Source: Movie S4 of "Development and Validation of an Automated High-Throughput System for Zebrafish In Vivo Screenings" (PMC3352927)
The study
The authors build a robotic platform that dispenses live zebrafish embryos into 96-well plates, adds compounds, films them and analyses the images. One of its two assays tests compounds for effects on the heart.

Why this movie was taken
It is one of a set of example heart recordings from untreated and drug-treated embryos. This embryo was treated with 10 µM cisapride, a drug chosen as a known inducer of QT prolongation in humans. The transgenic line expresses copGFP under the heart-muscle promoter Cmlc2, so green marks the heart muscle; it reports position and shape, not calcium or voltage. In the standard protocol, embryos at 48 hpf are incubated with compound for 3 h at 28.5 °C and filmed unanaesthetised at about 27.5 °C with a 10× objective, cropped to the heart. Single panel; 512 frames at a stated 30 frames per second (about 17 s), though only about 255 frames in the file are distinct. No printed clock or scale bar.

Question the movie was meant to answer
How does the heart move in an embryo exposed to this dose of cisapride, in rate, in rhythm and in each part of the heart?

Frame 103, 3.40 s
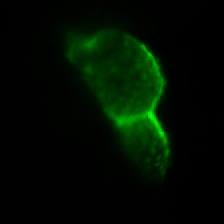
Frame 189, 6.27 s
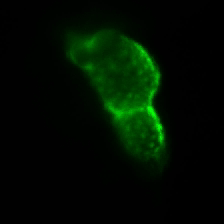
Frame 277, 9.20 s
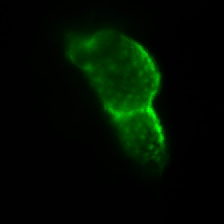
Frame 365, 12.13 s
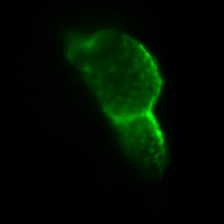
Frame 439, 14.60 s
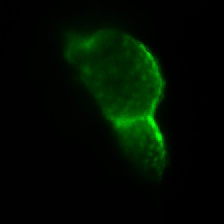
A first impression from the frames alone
Filling switches between two levels lasting several seconds while the beat stays on time. Seen: the kymograph shows large canal excursions from about 1.4 to 4.3 s, a run of clearly smaller ones from about 5.3 to 9.2 s, and mostly large ones again from about 10.7 s. The first beat, near 0.4 s, is also small and the next two climb, as if the recording opened at the end of an earlier low run. The beat near 4.8 s already looks slightly reduced, so the fall may take two beats. Beat spacing stays close to 0.49 s. A phase artefact is unlikely, because settled filled frames (5.80 s against 13.10 s) show the same difference. Inference: something slower than the beat sets filling, such as venous pressure, autonomic tone, movement of the unanaesthetised embryo, or a drug effect on relaxation. Seventeen seconds cannot show whether it recurs, and one embryo cannot link it to cisapride.

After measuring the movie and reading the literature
The atrium's squeeze changes its starting end
In one drug-treated fish embryo, the atrium usually begins its squeeze at the vein end, but in the 8 weakest of 35 beats the valve end moved as early or earlier, and the ventricle filled much less although the beat stayed on time.

This embryo's atrium beats about every 0.49 s and drives the canal between the chambers back and forth. The first reader saw the size of that movement fall for several seconds and recover. That is real: of 35 beats, 21 are full, 6 intermediate and 8 low, while the interval holds at 14.61 +/- 0.25 frames. It is graded rather than a clean switch, with partial dips at beats 21, 25 and 33 among full beats. Duplicate frames, looping and sampling phase do not explain it; resting landmarks shift by only tenths of a pixel vertically, although those shifts and sharpness do correlate with excursion.

The frames also show a change in the order of the squeeze. On full beats the inflow tip tightens first and the canal side is still slack. On low beats the canal side moves first or together with the tip, which is later dragged upward (averages). Per beat, the tip leads in 21 of 21 full beats; the canal leads in 7 of 8 low beats and ties in one, by only about 6 ms. The lag tracks excursion at rho 0.91, against at most 0.46 for shifted series. Atrial windows that avoid the canal agree in direction, rho 0.46-0.85.

Some results went against me. Tip onset on the beat clock is unchanged, so the canal side is early rather than the tip late. The left wall shortens its lag without reversing. Two earlier onset measures failed or gave the opposite sign, and the final one was chosen after seeing the averages.

A preload change fits less well: resting atrial area does not fall before the drop, and the resting ventricle shrinks afterwards. A stiffer ventricle should delay the canal, not advance it. My inference is that the leading site or exit path of atrial excitation wanders and that an early squeeze at the canal end pushes less forward. GFP shows motion only; cause, blood flow and electrical origin are untested.

The slow modulation is absent in 3 of 3 other beating movies, but the per-beat order measure was not run on them, and one embryo per condition cannot implicate cisapride.

The paper presents this movie as ventricular failure, so filling is probably passive stretch. I found no mention of slow modulation or contraction order there. Ectopic atrial and canal-side activity is known in isl1-deficient embryos. Voltage or calcium imaging at 100 frames/s or more, in treated and untreated siblings, would decide.

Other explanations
Likelihoods overlap because mechanisms can coexist.
1. Slow preload change (first reader's venous pressure). For: runs last seconds; resting ventricular area and canal position correlate with excursion (rho 0.53, 0.46). Against: resting atrial area does not fall at the drop (3,727 to 3,715 px); the resting ventricle shrinks after the drop and is still small when large beat 20 arrives; does not predict the order. About 15%.
2. Ventricular stiffness or tone. For: low beats move the tip, full beats move the canal. Against: the canal and upper wall start earlier in low beats, opposite to a stiffer load. About 20%, possibly contributing.
3. Weak or blocked inflow-end contraction, the canal side being early for another reason. For: tip is pulled passively in low beats. Against: tip onset is not later on the beat clock while the canal is about one frame earlier. About 15%.
4. Embryo movement, tilt or focus. For: small correlations of resting sharpness and vertical shift with excursion. Against: shifts of at most 0.18 px vertically. About 4%.
5. Sampling or threshold artefact. Against: slower low beats should delay the canal crossing, not advance it; four thresholds agree; rho 0.94 after removing sampling phase. For: lags are sub-frame and the method was settled after seeing the averages. About 4%.
6. Ventricular ectopic contraction. Against: early movement expands the ventricle. About 2%.
7. Autonomic input shifting the pacemaker site: not testable here; a possible cause of the best explanation rather than an alternative.

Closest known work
Nearest, PMC8558220 (opened by keyword): voltage mapping at 48 hpf; controls activate from the sinoatrial region to the AV junction; isl1 morphants show dispersed ectopic atrial sites and AV-canal activity near pauses. Same: stage and the idea of canal-side automaticity. Differs: gene knockdown with bradycardia and sinus pauses, activation still mostly from the inflow. Left as new here: a motion-order change at nearly constant rate, graded, tied beat by beat to excursion, in one embryo of a movie classed as ventricular failure.
PMC7844309 (opened by keyword): review of zebrafish LQT2 models; repeats the source paper's cisapride result; silent ventricle with homozygous zkcnh2 loss, sinus exit block in reggae, 2:1/1:1 switching in breakdance. No atrial order in the passages found.
PMC10185342 (opened by keyword): pacemaker identity spreads across the atrium in nr2f1a mutants; developmental, not beat to beat.
PMC3473062 (title and opening only): sinus venosus-atrium pacemaker cells.
PMC5142188 (Stoyek 2016, autonomic control of the pacemaker): not available, unchecked.
Nine searches, limited to the open collection, found no closer case.

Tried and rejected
Preload fall before the drop: not seen in resting atrial area. Preceding interval against excursion: rho 0.16, p 0.39. Absolute tip-edge threshold: failed in most full beats because that edge hardly moves, and within the 10 beats it measured gave rho -0.92, opposite in sign; those are nearly all low or partial beats with a passively pulled tip, so I set it aside. Rim-based lag in the same call gave rho 0.76, supporting. Onsets from an early baseline were contaminated by resting creep and gave nothing (canal rho -0.24, upper wall 0.20). The final onset rule (baseline just before onset, canal from its own turning point) was chosen after seeing the averaged frames, so it is not a blind test. Interval against lag: rho -0.38, p 0.03, uncorrected. Whole-heart PC1 amplitude understates the effect (CV 6.7% against 14.4%).

